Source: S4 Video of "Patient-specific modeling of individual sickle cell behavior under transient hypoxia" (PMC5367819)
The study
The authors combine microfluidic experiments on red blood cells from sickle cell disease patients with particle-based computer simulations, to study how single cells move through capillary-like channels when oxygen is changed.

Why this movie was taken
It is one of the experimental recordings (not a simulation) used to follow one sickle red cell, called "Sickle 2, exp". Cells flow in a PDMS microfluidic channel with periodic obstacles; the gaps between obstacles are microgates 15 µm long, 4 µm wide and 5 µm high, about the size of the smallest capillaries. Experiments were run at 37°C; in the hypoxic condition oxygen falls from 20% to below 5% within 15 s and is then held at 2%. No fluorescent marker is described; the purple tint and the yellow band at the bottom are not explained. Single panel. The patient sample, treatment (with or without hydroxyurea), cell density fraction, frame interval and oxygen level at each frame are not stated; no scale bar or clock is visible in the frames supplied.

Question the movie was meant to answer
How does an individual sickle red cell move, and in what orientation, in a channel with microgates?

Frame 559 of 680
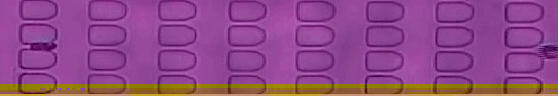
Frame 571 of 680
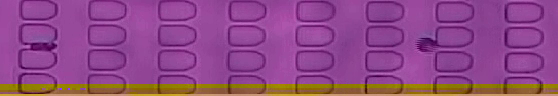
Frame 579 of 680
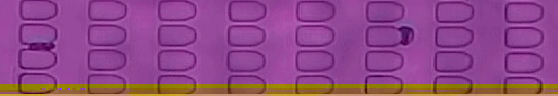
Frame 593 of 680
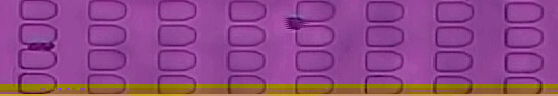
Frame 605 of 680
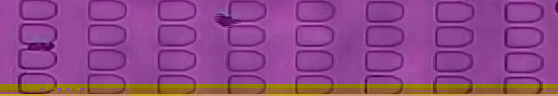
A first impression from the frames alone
One red cell changes from soft to plugging while in transit. Frames and notes: the cell arrives soft, rounding up within about two frames of a gate (571), cupping over a post nose (579) and draping around it (582). At 593 and 605 it leaves gates broad in front with a thin tail, and after 605 the tail persists as an angular horn. It also looks darker and about a tenth smaller in area, slows from about 8 to 12 frames per gate, and lies still in the outermost lane at 640-679. Known: deoxygenated hemoglobin S polymerizes after a delay and stiffens the cell. Inference: the delay may have ended inside the array, so soft and occluding behaviour belong to the same cell. Folding, an edge-on view, water loss, cropping or adhesion could mimic this.

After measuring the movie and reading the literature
One cell changes shape mid-journey, then sticks
One of five sickle red cells compared in this movie went from soft and round to angular and horned while passing five narrow gaps and then stuck in the sixth, but two others darkened and still passed, so stiffening inside the array is plausible rather than proven.

A late red cell can be followed without a break from frame 557 to 615. At first it behaves as a soft cell: it rounds up after a gate (571-573), flattens on a post nose (575-579) and slides round it (581). De-interlaced fields show a pale centre and smooth outline. After gate 5 it is angular, with a horn visible to about 611-613. It then drifts to the top lane and stops at gate 6. Only a thin strip is visible there, but it is absent before 619 and still from about 625 to 679 (frame correlation 0.91-0.97 from 631). The described events are therefore real, in one cell.

The supporting signs are weaker than they look. The cell loses 16% of its area and darkens by 28%. I tracked every other free cell in the movie that crossed at least four chambers. The leader loses the same 16%, darkens by 42% and passes. Cell 307-357 darkens, is already angular and passes. Cell 461-533, which took the same route and the same post stall, does not change and passes. So two of three well-measured passing cells also darken, and an apparent darkness step after gate 5 vanishes when cell 307 is the reference. The slowing rests on one 12-frame interval. Flow itself had not failed: a neighbour crossed gates in about 8 frames meanwhile.

What remains is a sequence: soft-looking, then angular, then stuck, in 1 of 5 cells. Matching the long-tracked cell's dwells to Fig 3c dates it to about 34-36 s, on the low-oxygen plateau, and the paper's sickling delays make onset plausible. Polymerization during transit is the best single reading, at about 50%. A denser cell that met gate 6 badly oriented after its lane change, or slow recoil from a fold, would also fit. Stiffness, recoil, local oxygen and release on reoxygenation could not be tested, so the cause is open.

In S3 one of three tracked cells passes freely, keeps a forked dark shape and sticks from 464, but without loss of area. A possible S7 case was judged only by eye.

The source paper states and simulates sickling followed by trapping but does not show this cell. Cells sickling and stiffening in flow and then being retained is already reported (PMC9963977). What is left is a single-cell illustration of known biology.

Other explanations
(1) A denser cell whose stiffness did not change much, which lodged because it met gate 6 badly oriented after a post stall and lane change: about 27%. For: dark and small on entry (0.82 vs 0.59); cell 307 shows that an angular cell can pass, so orientation matters. Against: it cupped and draped like a soft cell at 575-582.
(2) Tilt or folding after squeezing with slow recoil, no polymer: about 15%. For: target integrated OD shows no trend (222, 234, 194, 241, 241); the horn is seen for only about 8 frames (0.27 s) and its metric fades at 611-613; the leader changes similarly in looks, disc to half-moon, and passes. Against: after earlier gates this cell rounded within 2-4 frames.
(3) Water loss or adhesion: about 8%, not testable here.
(4) Flow slowdown: not supported (concurrent cell about 8 frames per gate).
(5) Track swap or splice: unlikely; tracking continuous to 615, last hop 617-621 partly out of view but the nearest other cell was about 290 px away.

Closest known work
Nearest: PMC9963977 (passages opened): most sickle cells 'were sickled and consequently stiffened while flowing upstream of the micro-slits during deoxygenation and were quickly retained'. Same principle; different device (slits), described for the population. Left as new: only that one cell is followed gate by gate from soft-looking to lodged. PMC5367819 (source, opened): same device, delay-then-stiffen model, trapped cells; not this cell. PMC7982466 (review, passages opened): describes Du et al. 2015 (same pillar assay: delay time, sickled fraction, single-cell obstruction) and Lu et al. 2017 (occlusion on the time scale of microvascular transit); neither original opened, one guessed id for Du et al. unavailable. PMC11008125 (passages opened): single-cell sickling kinetics in static, settled cells.

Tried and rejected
A darkening step after gate 5 relative to control 461: dropped, because cell 307, which passes, shows the same jump in that chamber. Area and OD as markers of plugging: dropped, because the leader and cell 307 change too and pass. Horn radial profile as a unique marker: dropped, one control frame scores as high. Gate time in S3: not used, a second S3 cell also appears to slow. First dark-extent test of the lodged strip: too noisy, replaced by a check. Recoil time could not be fitted with every second frame kept.

